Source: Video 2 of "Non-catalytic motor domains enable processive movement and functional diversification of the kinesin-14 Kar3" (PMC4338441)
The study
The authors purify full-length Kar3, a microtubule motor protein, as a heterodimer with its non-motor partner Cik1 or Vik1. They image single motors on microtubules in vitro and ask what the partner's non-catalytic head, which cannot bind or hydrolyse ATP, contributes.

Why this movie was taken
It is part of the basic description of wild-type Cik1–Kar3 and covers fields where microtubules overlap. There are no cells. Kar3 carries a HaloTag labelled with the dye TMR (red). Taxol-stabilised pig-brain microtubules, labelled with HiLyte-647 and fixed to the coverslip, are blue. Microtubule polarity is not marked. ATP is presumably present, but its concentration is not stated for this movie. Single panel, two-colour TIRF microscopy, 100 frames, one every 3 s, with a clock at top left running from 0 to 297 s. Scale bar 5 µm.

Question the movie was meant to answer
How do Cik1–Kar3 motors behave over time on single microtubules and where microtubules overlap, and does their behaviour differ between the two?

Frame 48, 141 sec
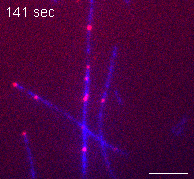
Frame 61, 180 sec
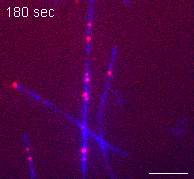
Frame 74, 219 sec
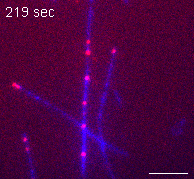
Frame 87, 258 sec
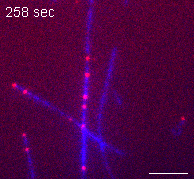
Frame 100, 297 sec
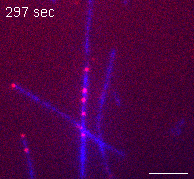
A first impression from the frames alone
Up-going and down-going motors run on tracks about 0.2 µm apart, and one motor crosses that gap as it reverses. Seen: one motor walks up the bundle, passes descending motors, steps back at the upper edge at about 213-219 s, moves to the descending side and later runs down 2.4 µm on an unbroken track. Upward and downward spots in the same channel are offset sideways by roughly 0.2 µm, so channel registration is not the cause. Established: a crosslinked pair of microtubules should lie only tens of nm apart, and a kinesin-14 dimer is also only tens of nm long. Inference: a gap this wide is hard to bridge with one molecule. The filaments may converge near the edge, there may be three or more filaments, the motor may hop through solution, or the switching unit may be a larger complex. This challenges the simple picture of one motor gripping both filaments.

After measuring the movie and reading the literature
Kar3 spots switch between lanes 150 nm apart
In one pair of oppositely pointing microtubules, upward- and downward-moving Kar3 spots keep to two lanes about 150 nm apart, and in 4 of 6 clear turns at the top edge a spot shifted sideways to the other lane between two frames 3 seconds apart; how it crosses the gap is untested.

What cannot be tested comes first: how the motors cross. Frames are 3 s apart, bright spots saturate, filament number is unknown, and none of four other movies has a usable antiparallel pair. Everything below is one bundle.

Cik1-Kar3 walks only toward minus ends, so a spot that turns round in an overlap should have changed filament. The paper concluded this from a kymograph, drawing the filaments stacked in contact. The first reader saw two lanes instead.

The lanes are real. After drift correction, isolated up- and down-movers lie 153 nm apart (CI 132-168). Of 36 up spots 35, and of 52 down spots 46, are nearer their own lane; by track segments (16) the gap is 140 nm, permutation p=0.00025. Spots on the single-filament stretch scatter by only 13-20 nm, and the microtubule channel broadens and roughly doubles in the overlap, centred between the lanes. Drift, misregistration and reversal on one filament are poor explanations. The reader's 0.2 µm was somewhat high.

The named motor moves 142 nm sideways between frames 72 and 73, with little movement along the filament and no loss of signal, then runs down 2.4 µm. Of eight arrivals at the top edge, six can be followed; all six turn back, and four of them step sideways by 120-165 nm between frames. Two of six do not: they pass through positions between the lanes. The bottom turns also linger between lanes for roughly 10-20 s. So the wide gap is secure for the lanes, but not at every turning point.

Is it a puzzle? One dimer's coiled coil is 61 nm, and the inferred average space between surfaces is about 128 nm. The spots seen turning are at least twice as bright as the faintest mover, and the paper reports that many moving complexes contain several dimers. A team reaching across is my leading guess, at about 35%. Against it stand the paper's dye-mixing and bleaching data, one faint track as reference, and a team model predicting spreads of at most 50 nm. Local convergence of the filaments, favoured by the intermediate positions, and hopping through solution are each about 25%; zero losses in six still allow up to about 39%.

The observation is confirmed. The challenge to one motor gripping both filaments holds for the average lane spacing and is undecided at the turns. Track switching is already in the source paper, and Kif15 is a known track switcher. What remains new is the measured gap, absent from the source passages and figures examined and from ten searches. It is a modest, single-bundle result.

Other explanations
1. Direction reversal on one filament: against, direction predicts lane (16 segments, p=0.00025) and blue widens. About 3%.
2. Drift, registration or overlapping spots: against, one channel, drift removed, isolated spots, 13-20 nm null. About 2%.
3. Touching filaments with dyes displaced outward on the stalk: against, scatter on a single filament is only 13-20 nm and the blue width agrees with separation. May inflate the gap, by perhaps 25 nm. About 5% as whole cause.
For the crossing step:
4. Filaments converging, or a loose tip bending across, where turns happen. For: intermediate positions at y=73-75 in 2 of 6 top turns and at the bottom turns; gap CI at y=72-76 is 82-191 nm from only 3 up spots. Against: 4 of 6 turns step 120-165 nm. About 25%.
5. Detach, hop through solution, rebind. For: no bridge needed. Against: 0 of 6 lost, but up to about 39% loss is compatible, and 3 s frames hide a brief detachment. About 25%.
6. Unresolved third filament. Blue rises 2.1-2.5 fold, close to two filaments, but illumination and labelling are uneven and blue stays high below y=100. About 10%.
Team bridging about 35%, other about 5%.

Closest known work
Nearest: PMC4338441 (source; text passages, figures and Supplementary file 1 opened): same bundle, same reversals, track switching already concluded. Left as new: the two-dimensional lanes, the 153 nm gap and its mismatch with one dimer's length.
PMC3965211 (Kif15; opened): track switching at intersections, about 1 in 5, explained by a bridge structure of the tetramer; no wide gap in the passages read.
PMC5216134 (KlpA; opened): kinesin-14 direction depends on whether its tail shares the track; a change of direction rather than of lane.
Abstracts only: PMC5992172 (Ncd tail anchorage), PMC7244531 (Ncd helical sliding), PMC6037785 (HSET-tubulin clusters).
Ten searches found no sideways gap measured at kinesin-14 reversals; non-open papers could not be checked.

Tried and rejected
Uncorrected positions gave a false drift of lane with time. A cubic blue axis was distorted by the filament crossing and was replaced by comparisons at equal height, a re-fitted axis and a straight down-lane line. The right-hand filament as scatter control was contaminated by false detections (63-77 nm) and is not used. Video 6 opposite movers mixed non-parallel filaments. My first count of 'all arrivals return, steps complete within a frame or so' was too generous: the recount gives 6 of 8 followable, 4 of 6 between-frame steps, and intermediate positions in the rest. Six down spots and one up spot lie on the wrong side; two of the six are the named motor pausing at frames 83-84. Down-lane scatter in the overlap (52 nm) is wider than on the single filament. Brightness is a lower bound because 36% of initial detections contain saturated pixels.

